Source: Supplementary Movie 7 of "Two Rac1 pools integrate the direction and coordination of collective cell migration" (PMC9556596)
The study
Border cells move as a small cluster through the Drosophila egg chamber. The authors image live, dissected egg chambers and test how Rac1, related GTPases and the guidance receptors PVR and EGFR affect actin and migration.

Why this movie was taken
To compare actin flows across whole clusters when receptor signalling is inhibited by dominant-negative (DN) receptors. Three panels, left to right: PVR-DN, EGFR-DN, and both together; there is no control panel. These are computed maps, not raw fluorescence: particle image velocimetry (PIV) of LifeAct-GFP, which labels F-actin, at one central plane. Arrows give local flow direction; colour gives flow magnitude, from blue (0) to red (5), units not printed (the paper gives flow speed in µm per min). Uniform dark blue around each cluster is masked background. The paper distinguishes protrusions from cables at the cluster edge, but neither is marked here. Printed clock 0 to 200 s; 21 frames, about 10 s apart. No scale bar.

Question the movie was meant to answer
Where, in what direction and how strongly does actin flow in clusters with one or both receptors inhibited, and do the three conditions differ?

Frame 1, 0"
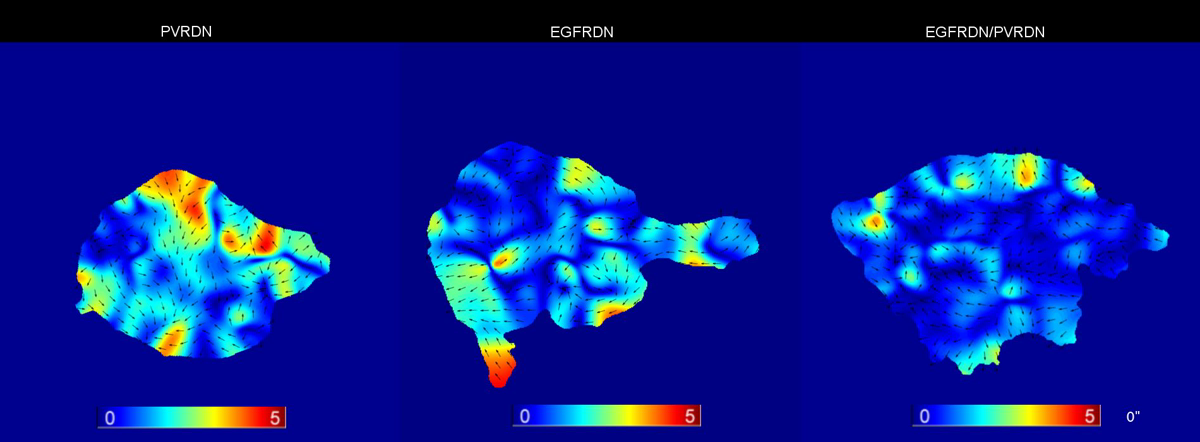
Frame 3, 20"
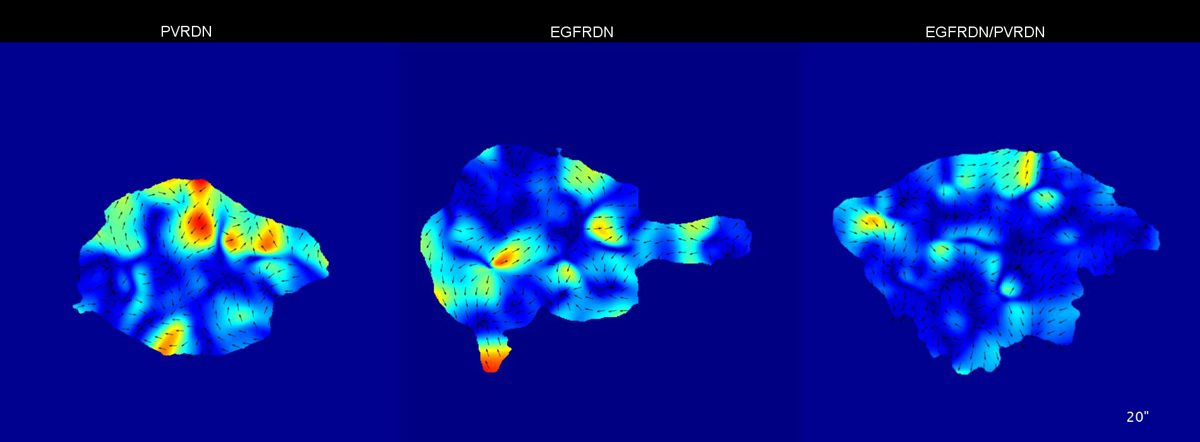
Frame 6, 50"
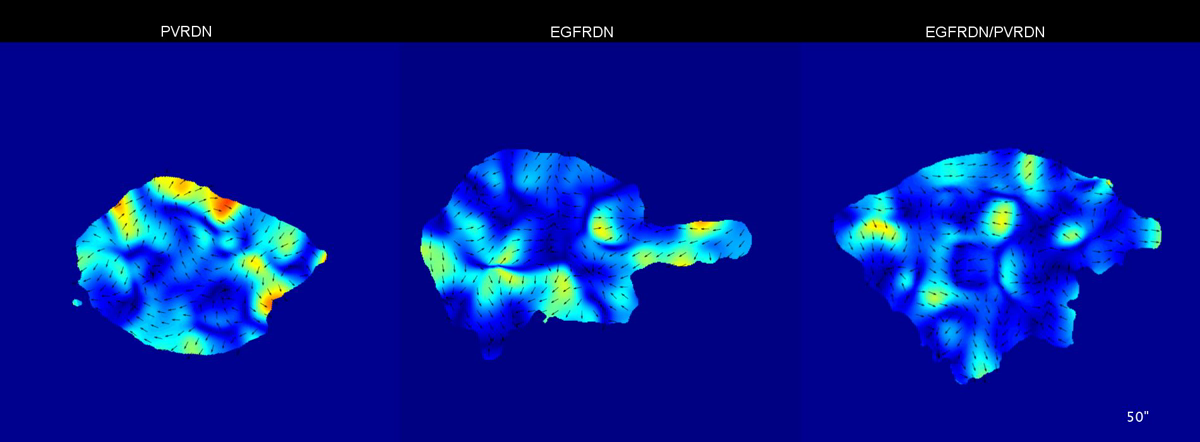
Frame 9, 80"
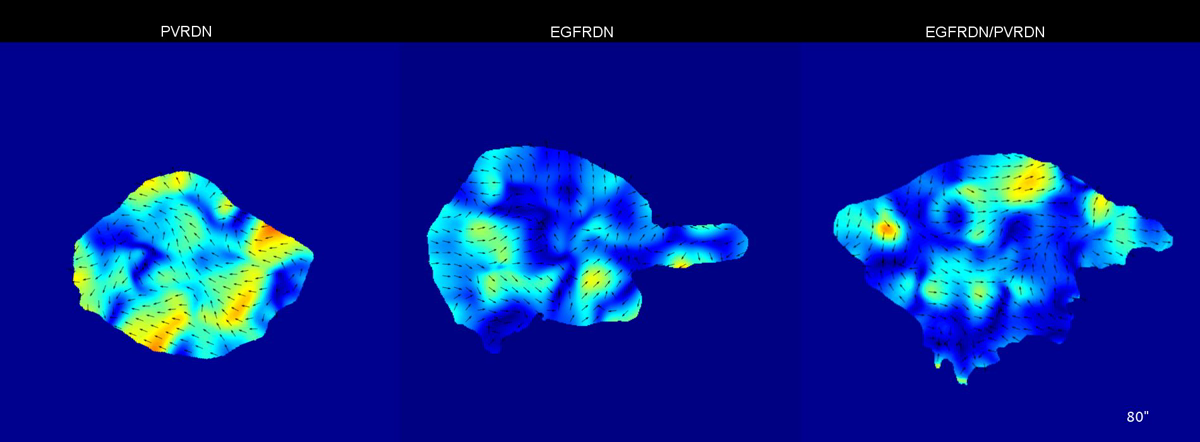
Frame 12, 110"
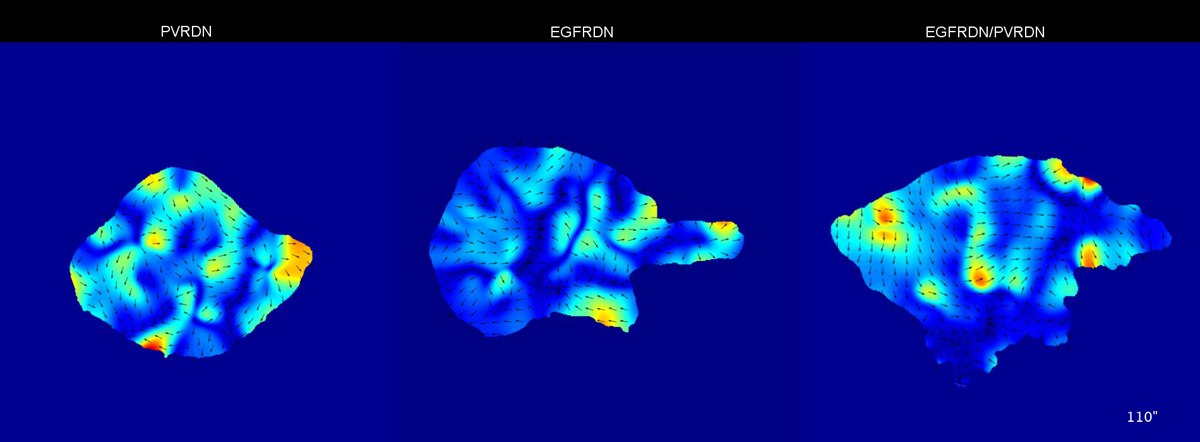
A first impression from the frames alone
One nearly fixed interior point organises diverging actin flow through most of the movie. Seen: a pinch point, with near-zero speed between two fast lobes, sits at almost the same place in the rear body. At 0-40" the lobe facing the long projection runs toward it while actin on the other side runs rearward. At about 60-90" flow comes in from the rear margin and fans out past the point. It weakens around 100" and the diverging pattern returns by 160-200". The notes call this a rear-body site that strengthens late, but the same place was already diverging at 0". Inference: a fixed source-like point suggests a structural landmark, such as a multicellular junction, a polar-cell contact or a local assembly site, and not a contractile focus, where flow should converge. Cells moving apart at a shared vertex, or motion out of the plane, would look similar.

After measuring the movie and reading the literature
Fixed "actin source" lies in faint cell interior
In the one published cluster movie with only EGFR inhibited, the computed actin-flow map spreads out from nearly the same interior spot for over three minutes, but the one matching raw image puts that spot in the faint middle of a single rear cell rather than at a junction, so a by-product of the flow computation or movement of that cell body is likelier than an actin-organising landmark, and neither has been tested.

The reader saw an interior point in the EGFR-DN cluster from which flow diverges through most of the movie. I rebuilt the vector field from arrows and colours, and the observation holds in this one cluster. Divergence near (497,266) px is positive in 21 of 21 frames and at or above the 98th percentile in 18; the point is the cluster's maximum in 14. It peaks near 3 /min at 20 s and 170 s, is weakest at 110-130 s, and drifts 1.5-2.5 um, about as far as the rear edge. Two corrections: the trough is later than stated, and speed at the point is not always near zero. Two other persistent sources lie further forward.

The decisive tests could not be run: no raw time series, accepted-vector map, z-stack or marker is published for this cluster. What follows about cause is inference.

The landmark reading finds no support. Figure 7c shows this cluster at the start as map and raw LifeAct side by side. In that single raw frame the point lies in the faint granular interior of one large rear cell, 5-7 um from its bright edges and about 8 um from the nearest visible multi-cell focus. No junction, cable or actin focus is seen there.

I lean, at about 45%, to weakly constrained PIV plus Gaussian interpolation. The evidence is mixed. One reading of the frame-1 jump is steeper than dense smoothed data allow, but the masked version is not, and steep values occur elsewhere in the cluster. On the control movie's raw panel my own PIV kept 94-96% of low-texture vectors, was stable to window size (r=0.88) and matched printed speeds moderately (r=0.63-0.71), although low-texture vectors sat at the search limit twice as often. Control divergence did not follow brightness. Pure noise is therefore too strong, and real motion of that cell body, in or out of plane, stays close behind at about 30%. A local actin source gets about 12%.

No comparable interior source appears in 3 of 3 other clusters' printed maps, although my control PIV gave a strong maximum in a protrusion. With one EGFR-DN cluster, nothing can be tied to EGFR. The paper analyses flow at cables and protrusions and uses negative divergence; in Fig. 7, Supp. Fig. 9 and the passages read it does not discuss interior sources. The nearest opened paper, PMC11802916, uses the same code on lamellae and reports sinks.

Verdict: observation right, landmark unsupported, cause unresolved; filed as artefact because that is the likeliest single cause, not because it is shown.

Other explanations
(a) Real divergence from motion of that cell body (flattening, nucleus or cytoplasm entering the plane, material moving to the contracting cortex): about 30%. For: drifts with the rear edge; time-mean sinks at (511,287) and (558,287) lie towards the lower cortex and notch; control PIV is stable. Against: nothing decisive; no z data. Projected area falls about 10%, partly loss of the short projection.
(b) Genuine local actin-assembly site in that cell: about 12%. For: strongest time-averaged source in the cluster. Against: no F-actin focus at the point in the 1 raw frame. Otherwise untested.
(c) Multicellular junction, polar-cell contact or cells parting at a vertex: about 5%. Against: at 0 s the nearest visible multi-cell focus is about 8 um away. Polar cells and membranes are not marked, and later raw frames are not published.
(d) Contractile focus: about 1%. Sign is divergent in 21 of 21 frames.
Remaining 7%: something else or a mixture.

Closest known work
Nearest opened: PMC11802916 (passages): the same PIV code in Drosophila macrophages, same 0.5 threshold and Gaussian interpolation, negative divergence (sinks) around the cell body, masked to lamellae. Left over here: a fixed positive-divergence point inside a cell body of one border cell cluster. PMC9556596 (source paper, passages and figures opened): same field, sinks at cables; interior sources not treated in what I read. Abstracts only: PMC4398973 (actin flow in colliding hemocytes), PMC7200163 and PMC8547955 (contractility in border cells). Six searches found no fixed interior actin source in border cells; the original method paper was not found.

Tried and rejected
- Junction or polar-cell landmark: no support in the 1 raw frame available; not excluded later.
- Repeated or frozen frames: none; successive differences in the EGFR panel are 8.4-12.3 grey levels.
- Temporal smoothing alone: a 20 s kernel cannot carry a pattern over 200 s.
- 'Dim areas are sources': not so in the control (r=-0.01).
- Pure PIV noise: against it, the control re-analysis.
- Steep-gradient test: suggestive unmasked, not supported when arrows are masked.

